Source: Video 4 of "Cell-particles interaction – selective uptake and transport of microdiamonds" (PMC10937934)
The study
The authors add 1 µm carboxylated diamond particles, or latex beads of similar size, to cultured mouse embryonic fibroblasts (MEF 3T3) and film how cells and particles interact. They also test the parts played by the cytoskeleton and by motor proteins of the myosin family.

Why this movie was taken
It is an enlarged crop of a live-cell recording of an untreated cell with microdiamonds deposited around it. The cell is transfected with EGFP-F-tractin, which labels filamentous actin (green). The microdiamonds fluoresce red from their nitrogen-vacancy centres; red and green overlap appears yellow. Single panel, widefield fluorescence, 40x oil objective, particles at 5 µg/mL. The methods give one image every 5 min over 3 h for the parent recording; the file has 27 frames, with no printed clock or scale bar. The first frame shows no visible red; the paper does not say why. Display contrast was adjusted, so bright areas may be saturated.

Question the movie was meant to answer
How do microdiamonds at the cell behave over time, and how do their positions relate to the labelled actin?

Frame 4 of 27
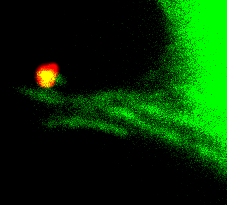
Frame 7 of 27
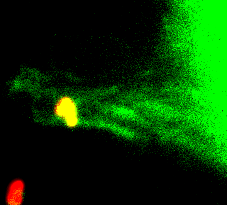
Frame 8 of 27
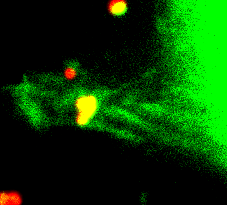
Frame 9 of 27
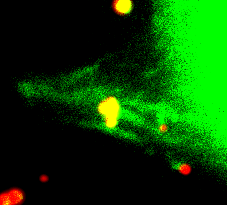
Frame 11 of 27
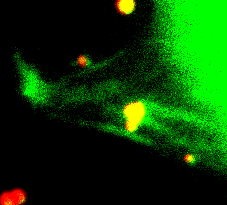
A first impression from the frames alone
The cluster passes a short bright F-tractin segment that stays put. In frames 4–8 a short, bright F-tractin segment stays at nearly the same place in the process while the cluster approaches at up to about 0.5 µm/min. By frames 9–10 the cluster is over or beside it, and strands are visible behind the cluster by frame 13. The bundle texture therefore does not seem to travel inward with the particle (seen). If so, the cluster is not simply riding on a bundle that flows rearward. It may be coupled to a different actin layer, such as a thin flowing cortex over static bundles, or be pulled by motors along stationary bundles (inference). This splits the 'rearward flow' explanation into two testable versions.

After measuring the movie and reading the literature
Diamond cluster outruns the actin bundles it passes
In one fibroblast arm, a clump of diamond particles slid several micrometres toward the cell body past bright actin bundles that hardly moved at first; later the clump slowed to about the speed of the bundles, and what pulled it is untested.

First, the limits. This is one cluster in one cell, with one supporting event in another arm of that cell. Filament speed, actin layers, microtubules, inhibitors and whether the clump is inside the cell could not be tested, so the cause is open.

A fibroblast arm captures a clump of fluorescent microdiamonds and carries it toward the cell body. The authors call this transport along actin filaments. The first reader noticed that a bright actin segment seemed to stay put as the clump went by. I measured both.

The movie is an exact crop of Video 3, offset by three frames, at 0.102 µm/px and 5 min per frame. Beads outside the cell gave a stage reference, good from frame 6 and poor before.

The segment is real; its centroid shifts about 3 px (0.3 µm) in frames 4-8. Over frames 6-9 the clump moves 5.8 µm inward at 0.29-0.48 µm/min while the actin pattern moves 0.5 µm. Correlation at the clump's own displacement is 0.39-0.64, against 0.82-0.93 at the near-zero one; artificial shifts up to 24 px were recovered. The kymograph shows the clump crossing a nearly vertical actin band. The clump is faster in 8 of 8 intervals for frames 5-13, 5 of 7 for 13-20, but 3 of 7 for 20-27, when both move 24 px. In slow intervals the correlation hardly separates the two speeds. So sliding is an early phase, and the bundles are slow rather than frozen. The second arm gives about 35 against 4 px over three intervals, and 58 against 11 over six with weaker matching. Video 1 is too coarse and Video 5 lacks an actin label.

During its fast phase the clump thus does not ride the visible bundle pattern. What it rides is unsettled. Immobile ventral stress fibres beneath moving dorsal actin are known in fibroblasts, where the nucleus is the cargo (PMC9120458). Surface beads and viruses usually move at actin flow speed, faster than here (PMC5299216, PMC2518865). A dim actin sheet beside the bundles hardly moved in frames 5-8, weak evidence against a thick flowing layer; the tip region gave inconsistent matches, some as large as the clump's. Motors or microtubules remain open, as the authors say. A treadmilling bundle can also keep its pattern while its filaments flow.

Fig. 2e shows the later part of the event without comparing bundle and clump motion, and I found no speeds in the passages read. What is left as new is a measured mismatch in one cell: a new instance of a known kind.

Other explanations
1) Whole bundle pattern flows rearward with the particle: excluded for frames 6-9 (0.39-0.64 correlation at cluster shift against 0.82-0.93); fits frames 20-27, where they co-move. About 0.05 for the early phase.
2) Filaments flow through a steady pattern (treadmilling; F-tractin exchanges; 5 min sampling): not excluded, about 0.2.
3) Thin flowing cortex above static bundles: about 0.4. For: standard mechanism for surface beads. Against: a dim F-tractin sheet beside the bundles moved only 0-3 px in 5->8 while the cluster moved 7-19 (correlations 0.73-0.82, secondary peaks 0.62-0.71, weak; 8->9 failed). Widefield cannot separate layers.
4) Motor-driven transport along bundles or microtubules, the authors' idea: about 0.3. For: cluster speed varies independently of the actin pattern. Against: internalisation not shown; inward actin travel would need a pointed-end motor or suitably oriented filaments, whereas myosin-X is barbed-end directed (established knowledge).
5) Stage drift or cell movement: excluded from frame 6 by beads; about 0.02.
6) A different segment in each frame: unlikely; correlation 0.81-0.85 between successive frames 4-9.
7) Aperture effect hiding motion along a bundle: reduced by including bundle ends and by shift controls; growth or shortening of ends could bias by a few px.

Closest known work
Nearest opened: PMC9120458 (passages read): in fibroblasts the nucleus rides moving dorsal actin cables while ventral stress fibres stay immobile at adhesions. Same: cargo moves rearward past immobile stress fibres. Differs: cargo is the nucleus, and the moving layer is seen there, not here.
PMC5299216 (passages read): 1 µm poly-lysine beads on Swiss 3T3 lamellipodia move rearward at 46.6 nm/s (about 2.8 µm/min); it states that bead and actin velocities have been found to be the same. Same: 1 µm bead, 3T3, inward. Differs: here 6-20 times slower and not matching the visible bundles.
PMC2518865 (passages read): HPV particles on actin protrusions at 2.2 µm/min, matching photoactivated actin flow of 2.5 µm/min. Differs in that measured match.
PMC12642665 (passages read): two actin networks at focal adhesions; no cargo.
PMC4714978 (search listing only): arcs flow centripetally and become ventral stress fibres.
Left as new: only the measured mismatch for a microdiamond cluster in one cell, with later speed matching.

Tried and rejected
Cell-body (nucleus/right edge) registration for drift: the two regions disagreed by up to a few px, so beads were used. Dim-cortex tracking to look for a flowing layer: ambiguous; the tip/behind window is unstable (correlations down to 0.21). Matches of 14 px at 6->7 (equal to the cluster's shift) and 21-24 px at 11->13 there could be inward flow of dim actin, or cluster halo and tip rearrangement; they do not form a consistent track. Segment-only tracking in 9->12 failed because of masking. Early upper-left bundle matches were noisy. Small single particles in the process could not be linked reliably between frames (positions). Searches found no paper reporting particles outrunning stress-fibre texture in this setting; these cover titles and abstracts only.

